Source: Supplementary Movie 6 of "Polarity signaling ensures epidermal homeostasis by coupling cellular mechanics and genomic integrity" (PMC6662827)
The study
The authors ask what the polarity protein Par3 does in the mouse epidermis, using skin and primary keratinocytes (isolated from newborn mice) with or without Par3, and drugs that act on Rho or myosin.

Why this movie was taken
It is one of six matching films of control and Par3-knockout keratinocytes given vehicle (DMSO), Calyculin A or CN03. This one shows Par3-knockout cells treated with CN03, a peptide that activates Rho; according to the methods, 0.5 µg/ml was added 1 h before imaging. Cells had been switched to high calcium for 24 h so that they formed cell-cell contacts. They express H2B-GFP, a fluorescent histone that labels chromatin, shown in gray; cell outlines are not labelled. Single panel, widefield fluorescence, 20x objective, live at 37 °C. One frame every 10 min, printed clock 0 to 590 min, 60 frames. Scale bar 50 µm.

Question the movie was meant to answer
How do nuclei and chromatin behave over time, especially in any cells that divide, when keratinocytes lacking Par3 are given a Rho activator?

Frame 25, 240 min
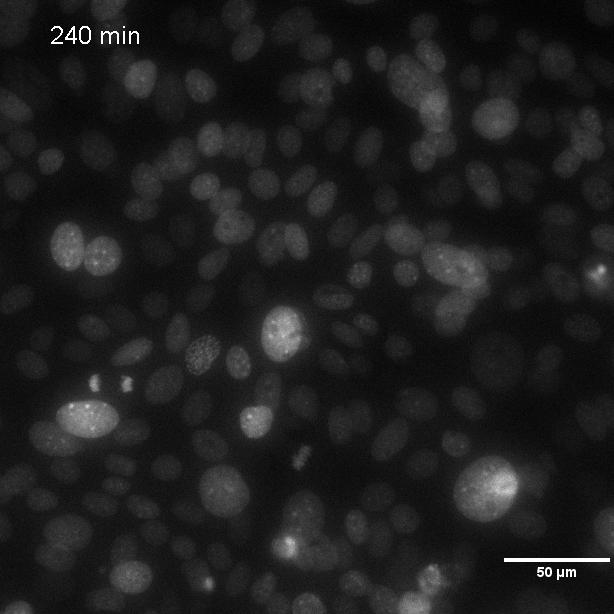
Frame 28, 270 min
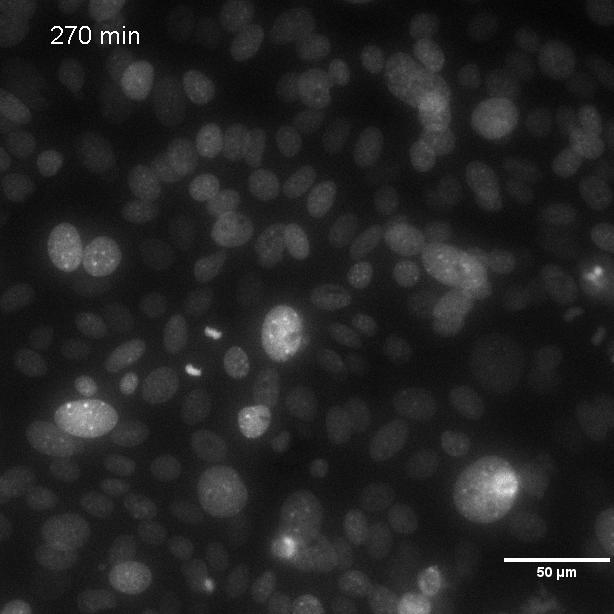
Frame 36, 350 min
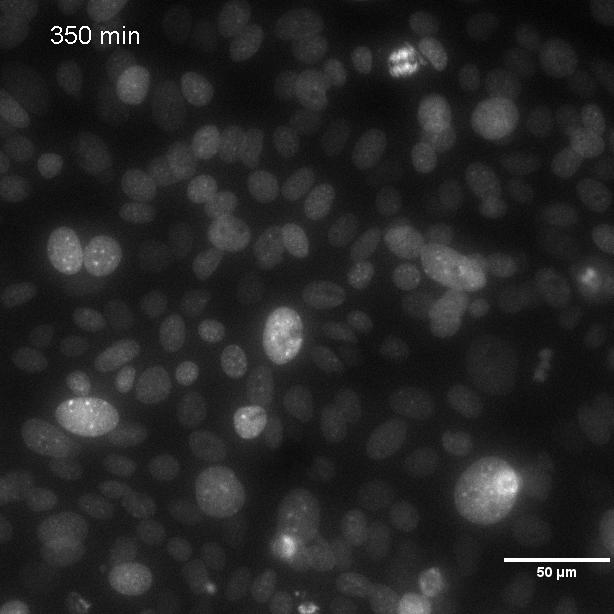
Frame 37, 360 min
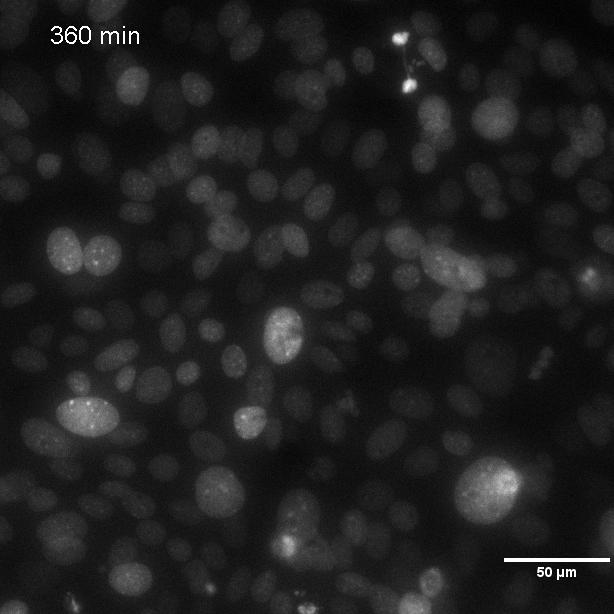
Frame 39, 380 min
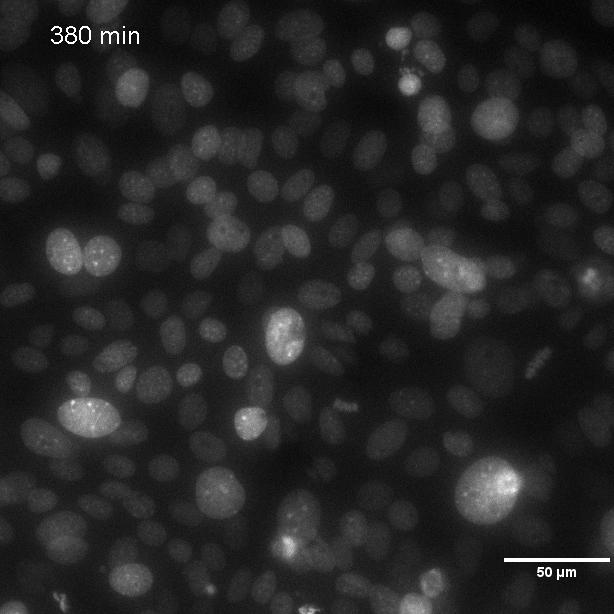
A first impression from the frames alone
A dark furrow spreads across a bright interphase nucleus while a dim neighbour disappears on one side and a similar nucleus emerges on the other. Seen: the nucleus is evenly speckled early on. By about 240-250 min it gains a dark band at the edge facing a dim neighbour. The band extends across it by 300-330 min, shifts, and leaves coarse patches by 590 min. The dim nucleus on that side is lost from view during this time, and a dim nucleus protrudes on the opposite side from about 400 min. Inference: a neighbouring cell may be crawling over or under this one, moving a deep indentation across its nucleus in a few hours, as might happen during stratification or delamination. A slow change of the nucleus's own chromatin, or folding of its envelope, is the alternative.

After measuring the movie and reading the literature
Neighbouring cells may groove skin-cell nuclei
In one bright skin-cell nucleus a dark groove spreads in from the side where a faint nucleus slides out of sight, and a similar faint nucleus later comes out on the other side; in three sister movies, thin dark cells line up with similar grooves.

First, the limits. The central event is one nucleus in one movie. Without a z-stack or envelope label, indentation cannot be shown; and an automatic check that dark lines continue outside the nucleus passed in only 7 of 17 frames of the sister movies (Movie 1, 3 of 5; Movie 3, 4 of 6; Movie 4, 0 of 6).

What is seen is solid. A bright, evenly speckled interphase nucleus has a dim neighbour on its right, whose outer edge moves from 20.7 to 12.4 um of the bright centre between 0 and 300 min and is lost in halo. At 240 min a dark notch opens at the edge facing it. Its front moves from 7.5 um off centre at 220 min to 1.4 um at 380 min, then turns back to 4.2 um at 420 min. From 390 min a dim nucleus emerges at upper left. Coarse texture nearly doubles and partly relaxes, while two stable control nuclei change little. Drift, focus and repeated frames do not explain it. There is more than one band, and the first also notches the dim nucleus, so the first reader's single furrow is too simple.

The best reading, at about 60%, is that a neighbouring cell, or a process of one, passed under or over this nucleus and pressed on it. Against it: the front turns back and was not followed to the far edge, the emerging nucleus is dimmer (24 against 36), and total signal falls by about 15% after its peak. Intrinsic chromatin change remains possible.

Sister movies offer look-alikes rather than repeats. By eye, a thin dark cell lines up with a groove in 1 nucleus of Movie 1, 1 of Movie 3 with 2 more becoming lobed nearby, and 2 of Movie 4. In one Movie 4 nucleus the groove recedes to an edge notch and the oval returns; in the other, a band is present before the process arrives, which does not fit. Absorption of light by the dark cell could explain some lines. Movies 1 and 3 are control cells without CN03, so look-alikes need neither Par3 loss nor CN03; for the labelled-neighbour event itself, seen once, this cannot be told. The dark cells are unidentified.

Figs 2 and 6 and the text passages read do not mention this; other figures were not viewed. The nearest work opened, PMC9376816, shows transient nuclear invaginations around inert slender obstacles. What may be new is only that the obstacle is another living cell.

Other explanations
1. A separate unlabelled process makes the main-movie groove, the dim nucleus being incidental: about 25% (a version of neighbour grooving, inside the 60%). For: look-alikes in 3 of 5 movies; notch in the dim nucleus. Against: no dark silhouette resolved here, though haze makes this uninformative.
2. Light absorbed by a dark (perhaps pigmented) process, without deformation: about 13%. For: silhouettes are darker than background. Against: edge notch in Movie 4 and lobed outlines in Movie 3. Not excluded in Movie 1 or the main movie.
3. Intrinsic chromatin change or envelope folding: about 20%. For: no envelope label, second band and patches, front turning back, Movie 4 band ahead of its process. Against: starts at the edge facing the neighbour; timing matches.
4. Two different dim nuclei: about 40% (question of identity; does not exclude grooving). For: brightness 36 versus 24.
5. Early apoptosis or prophase: under 4%; oval and intact to 590 min.
6. Focus, drift, bleaching or display artefact: under 3%; stable control nuclei stay even.
7. Par3 or CN03 effect: cannot tell. Look-alike grooves occur in control movies without CN03 (Movies 1, 3; Movie 3 has CalA), but the labelled-neighbour event was seen only once, in Par3KO + CN03.

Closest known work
Nearest opened: PMC9376816: nuclei passing slender microposts or single collagen fibres form transient deep local invaginations and keep their oval shape. Same: local reversible grooves. Differs: inert obstacle; what is left as possibly new is only that the obstacle is another living cell in a keratinocyte sheet.
PMC7293304 (opened): melanocyte dendrites surrounded by keratinocytes; no nuclear indentation in the passages read.
Abstracts only, not opened: PMC7563411 and PMC10907354 (entosis, crescent outer nucleus); PMC11923911 (nuclei in microgrooves); PMC8163813 (epidermal delamination).
Ten title-and-abstract searches found no paper on grooves left in keratinocyte nuclei by passing cells; full texts were not searched.

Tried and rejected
Automatic dark-ridge count per movie: mostly nucleoli, speckle and noise (8-116 'hits' of 192-276 sampled); rejected, so no incidence or comparison of conditions.
Line-continuation test: 7 of 17 frames among the darkest 11% of directions; Movie 4 0 of 6. Line finding was unstable, and areas in early Movie 3 suggest merged neighbours. It does not support the claim as a whole; continuity rests on images.
Control tracks that jumped (left pair B onto A; ref3) and the 'small bright' track, whose CV rose from 0.059 to 0.126 but which had slid off position, were not used.
Whole-side dim area: swamped by halo, showed no clear loss and gain; replaced by edge profiles.
Dark process beside the main nucleus: none resolved.

